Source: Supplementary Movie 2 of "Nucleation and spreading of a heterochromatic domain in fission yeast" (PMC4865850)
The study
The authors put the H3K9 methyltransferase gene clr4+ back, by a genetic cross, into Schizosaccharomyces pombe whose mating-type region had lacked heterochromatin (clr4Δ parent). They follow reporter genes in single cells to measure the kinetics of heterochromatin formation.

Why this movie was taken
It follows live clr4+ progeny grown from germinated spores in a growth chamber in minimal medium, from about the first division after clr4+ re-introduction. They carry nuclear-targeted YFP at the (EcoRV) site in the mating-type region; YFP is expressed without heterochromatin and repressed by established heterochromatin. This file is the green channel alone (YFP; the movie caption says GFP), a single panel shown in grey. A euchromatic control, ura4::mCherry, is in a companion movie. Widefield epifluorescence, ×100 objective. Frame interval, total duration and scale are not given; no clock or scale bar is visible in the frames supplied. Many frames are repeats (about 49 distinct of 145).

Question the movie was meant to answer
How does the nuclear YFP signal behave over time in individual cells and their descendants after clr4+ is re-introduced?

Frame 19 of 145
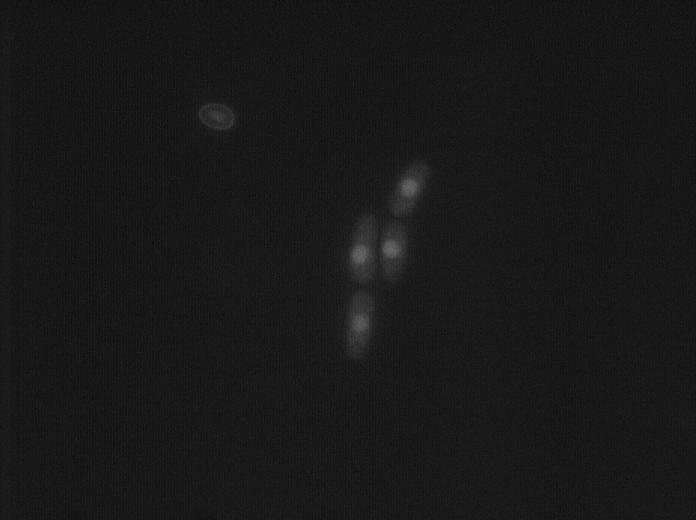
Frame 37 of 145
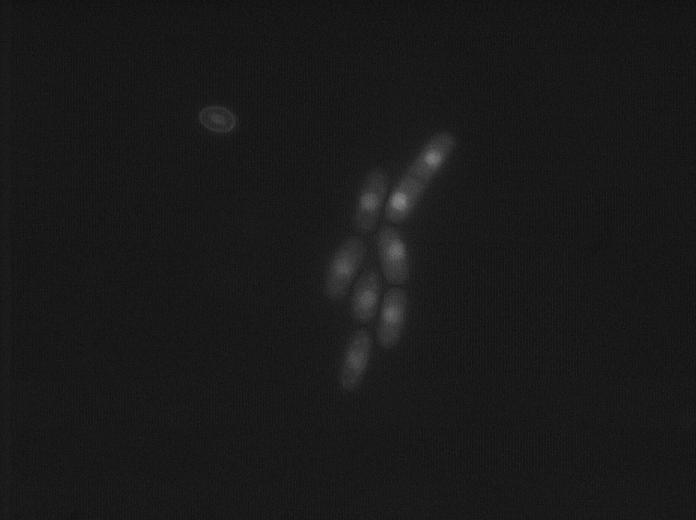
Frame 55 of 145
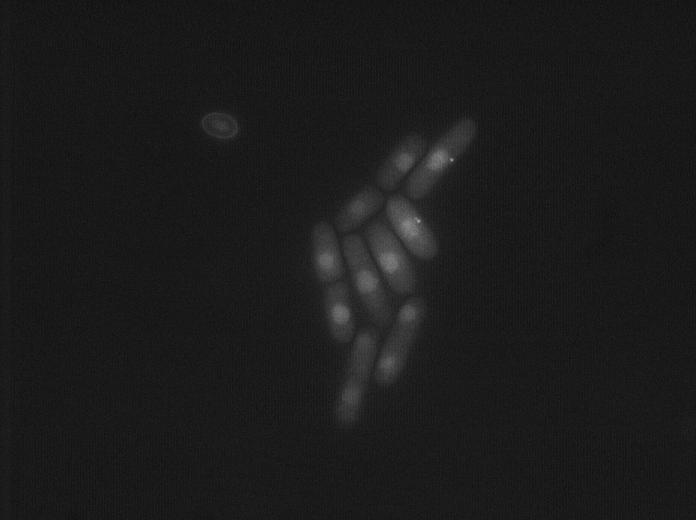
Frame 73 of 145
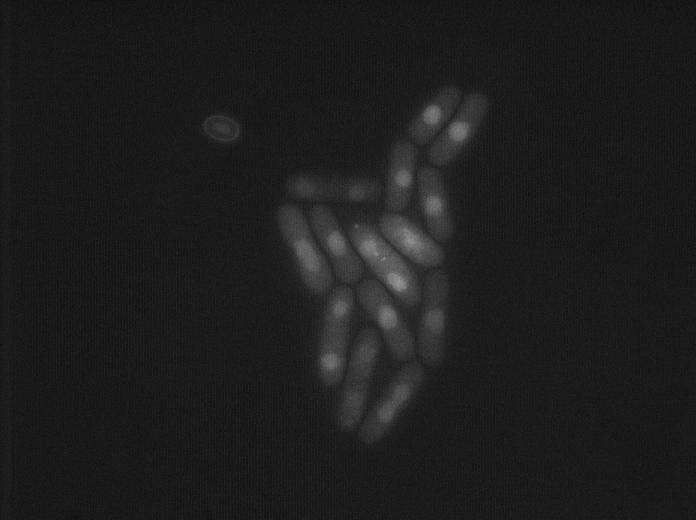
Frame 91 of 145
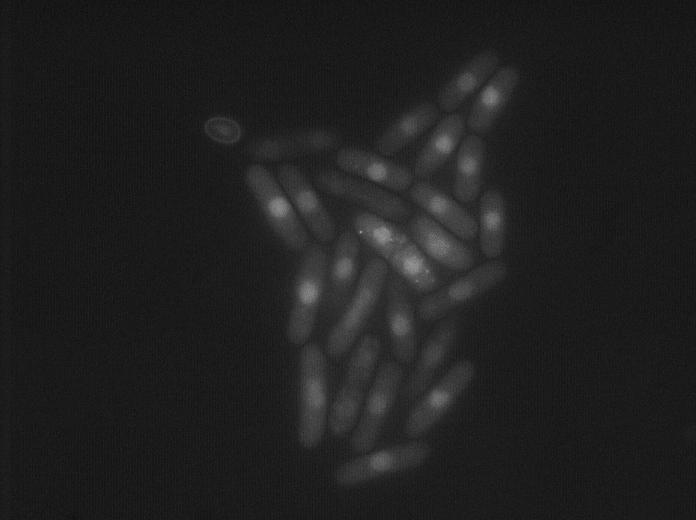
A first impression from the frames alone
Sisters from one dim mother take opposite YFP courses, and one rebounds. Seen: the mother's nucleus loses contrast as she lengthens (frames 42-50). At frame 54 her two nuclei already look unequal. The capping daughter stays faint to frame 73, while her sister regains a clear nucleus (58, 66) and divides into two clearly positive cells by 70. Established: stable YFP can only rise relative to growth if synthesis continues or resumes. Inference: the locus may have been briefly and partly repressed in the mother, then locked off in one daughter and escaped in the other, for example through uneven delivery of methylated parental nucleosomes at replication. This would make early silencing a reversible, branching process rather than a smooth decline. Mitotic stretching and focus could produce part of the dip, so the rebound needs a ratio measurement.

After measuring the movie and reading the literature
Yeast sisters diverge; one later regains its reporter
As yeast cells rebuild silent chromatin, the two sisters flagged really do go opposite ways although their mother's dimming is a false lead, and one generation later in the same line a cell lost most of its reporter relative to the control colour and its daughters then regained it (one case in one colony).

What cannot be tested comes first: there is one colony, no clr4-delta time-lapse to show how far an always-ON cell swings, and no chromatin measurement. What can be tested is whether YFP moves apart from mCherry, made from a euchromatic site in the same cells.

The flagged mother fails that test. From frame 37 to 49 both colours fade and the ratio stays at 0.45-0.50. Her two nuclei at frame 52-54 carry similar YFP, about 20% less in the capping one by integrated signal, and mCherry differs more.

The sisters do diverge. In the capping line YFP stays level while mCherry quadruples; the ratio falls to about 0.21 by frame 79. In the other, the ratio rises from 0.52 to 0.9-1.0. Of eight sister pairs followed, three diverged, all in this line. This rise is most simply a late approach to the ON level: every cell starts low because mCherry is bright at first, and two other lines of the same clone also rise. So the flagged frames do not show recovery from silencing.

Checking what happened next changed my reading. One daughter of the positive sister fell from 0.80 at frame 73 to 0.50 at 82 with steady mCherry. Her own two daughters fell together to 0.30 by 97. Then they parted: one line reached about 0.1, and the other's daughters returned to 0.63-0.71 by 103-106 and 0.51-0.78 at 115. The overlay shows orange cells turning yellow beside red cousins. Three apertures agree. That is the pattern the first reader described, one generation later, and once only.

What it means is open. YFP made no net gain for about a generation and then tripled, so synthesis probably paused and resumed. That may be reversible early silencing. It may also be expression noise: a neighbouring ON line drifted from 1.03 to 0.56 without turning off, and another cell dipped and recovered between 0.5 and 0.8. Uneven delivery of methylated nucleosomes is untested.

The paper reports stochastic silencing, nine events in 72 divisions, and says the silenced state is then inherited. Figs 2-5 and Supplementary Fig. 2 plot no lineage ratios. The nearest work I opened, PMC6070336, shows reversible fluctuation in trapped fission yeast cells at an ectopic site and a mutant mating-type locus. What is left is one example during first establishment at the intact locus. The next step is the same ratio along lineages in many colonies beside clr4-delta colonies.

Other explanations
1) Ordinary slow expression noise in ON cells (about 40% for the later fall and return; about 25% for the positive sister's rise). For: the nearby reference line itself drifted 1.03 (82) to 0.56 (100); cell R went 0.79, 0.52, 0.74, 0.51; clr4-delta YFP is broad. Against: 0.30 lies at the edge of the gap between low and high cells at frame 109, and the sister with the same 0.30 went on to 0.1.
2) Partial, reversible repression (about 35% for the later cell; about 15% for the original mother). For the mother: lower-clone cells at frame 37 are 0.43-0.60, upper 0.67-0.88. Against: post hoc, one colony (4 v 4 split, 1 in 70), blurred by 43-46; her own ratio never fell.
3) Focus or mitosis. Explains the mother. Ratios can jump at division: the capping sister's 0.70-0.78 at 52 was temporary, and frame 100 may include such a jump; it does not explain 0.51-0.80 lasting to 115. Part of the fall to 0.29 at 91 is high mCherry (71).
4) Wrong lineage link: unlikely; cells lie at the colony edge and are continuous in each new frame, but links were by eye.
5) Late rise as starting mCherry dilutes (0.35 at frame 1, about 0.5 at 13-25): fits the flagged rise, not the later fall and return.

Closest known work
PMC6070336 (Greenstein 2018, passages opened), nearest: normalised single-cell traces in fission yeast with distal reporter values fluctuating between OFF and ON, at an ectopic nucleator and in a mating-type mutant lacking REIII; narrow fluctuation at the intact locus. Differs: one old-pole cell per trap, nucleation already in place, no sister pairs, no first establishment. Left as new here: one fall and return, with the sister staying off, during first establishment at an intact mating-type region (n=1).
PMC4865850 (source, opened): same colony and one-way switch; no return reported.
PMC7398696 (budding yeast, passages opened): gradual repression via partial states over several cycles; warns that qualitative fluorescence scoring can miss intermediates. Fixed cells, no lineages.
Other searches: no match in titles and openings.

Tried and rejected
Mother repressed at 37-49: rejected, flat ratio. Bleaching: static ghost cell steady in both colours after frame 19. Aperture choice: directions hold. A unique rise at 52-70: rejected, two other lower-clone lines also rose (L 0.49 to about 0.7, P 0.54 to about 0.8). My earlier statement that both later granddaughter lines stayed low: wrong for one. A stable reference at 0.86-1.07: true only to frame 73; it later drifted to about 0.5. Movies 1 and 3 as repeats: rejected, same colony. Swollen bright cells were left out of the pair count. Frames are 8-bit and compressed.

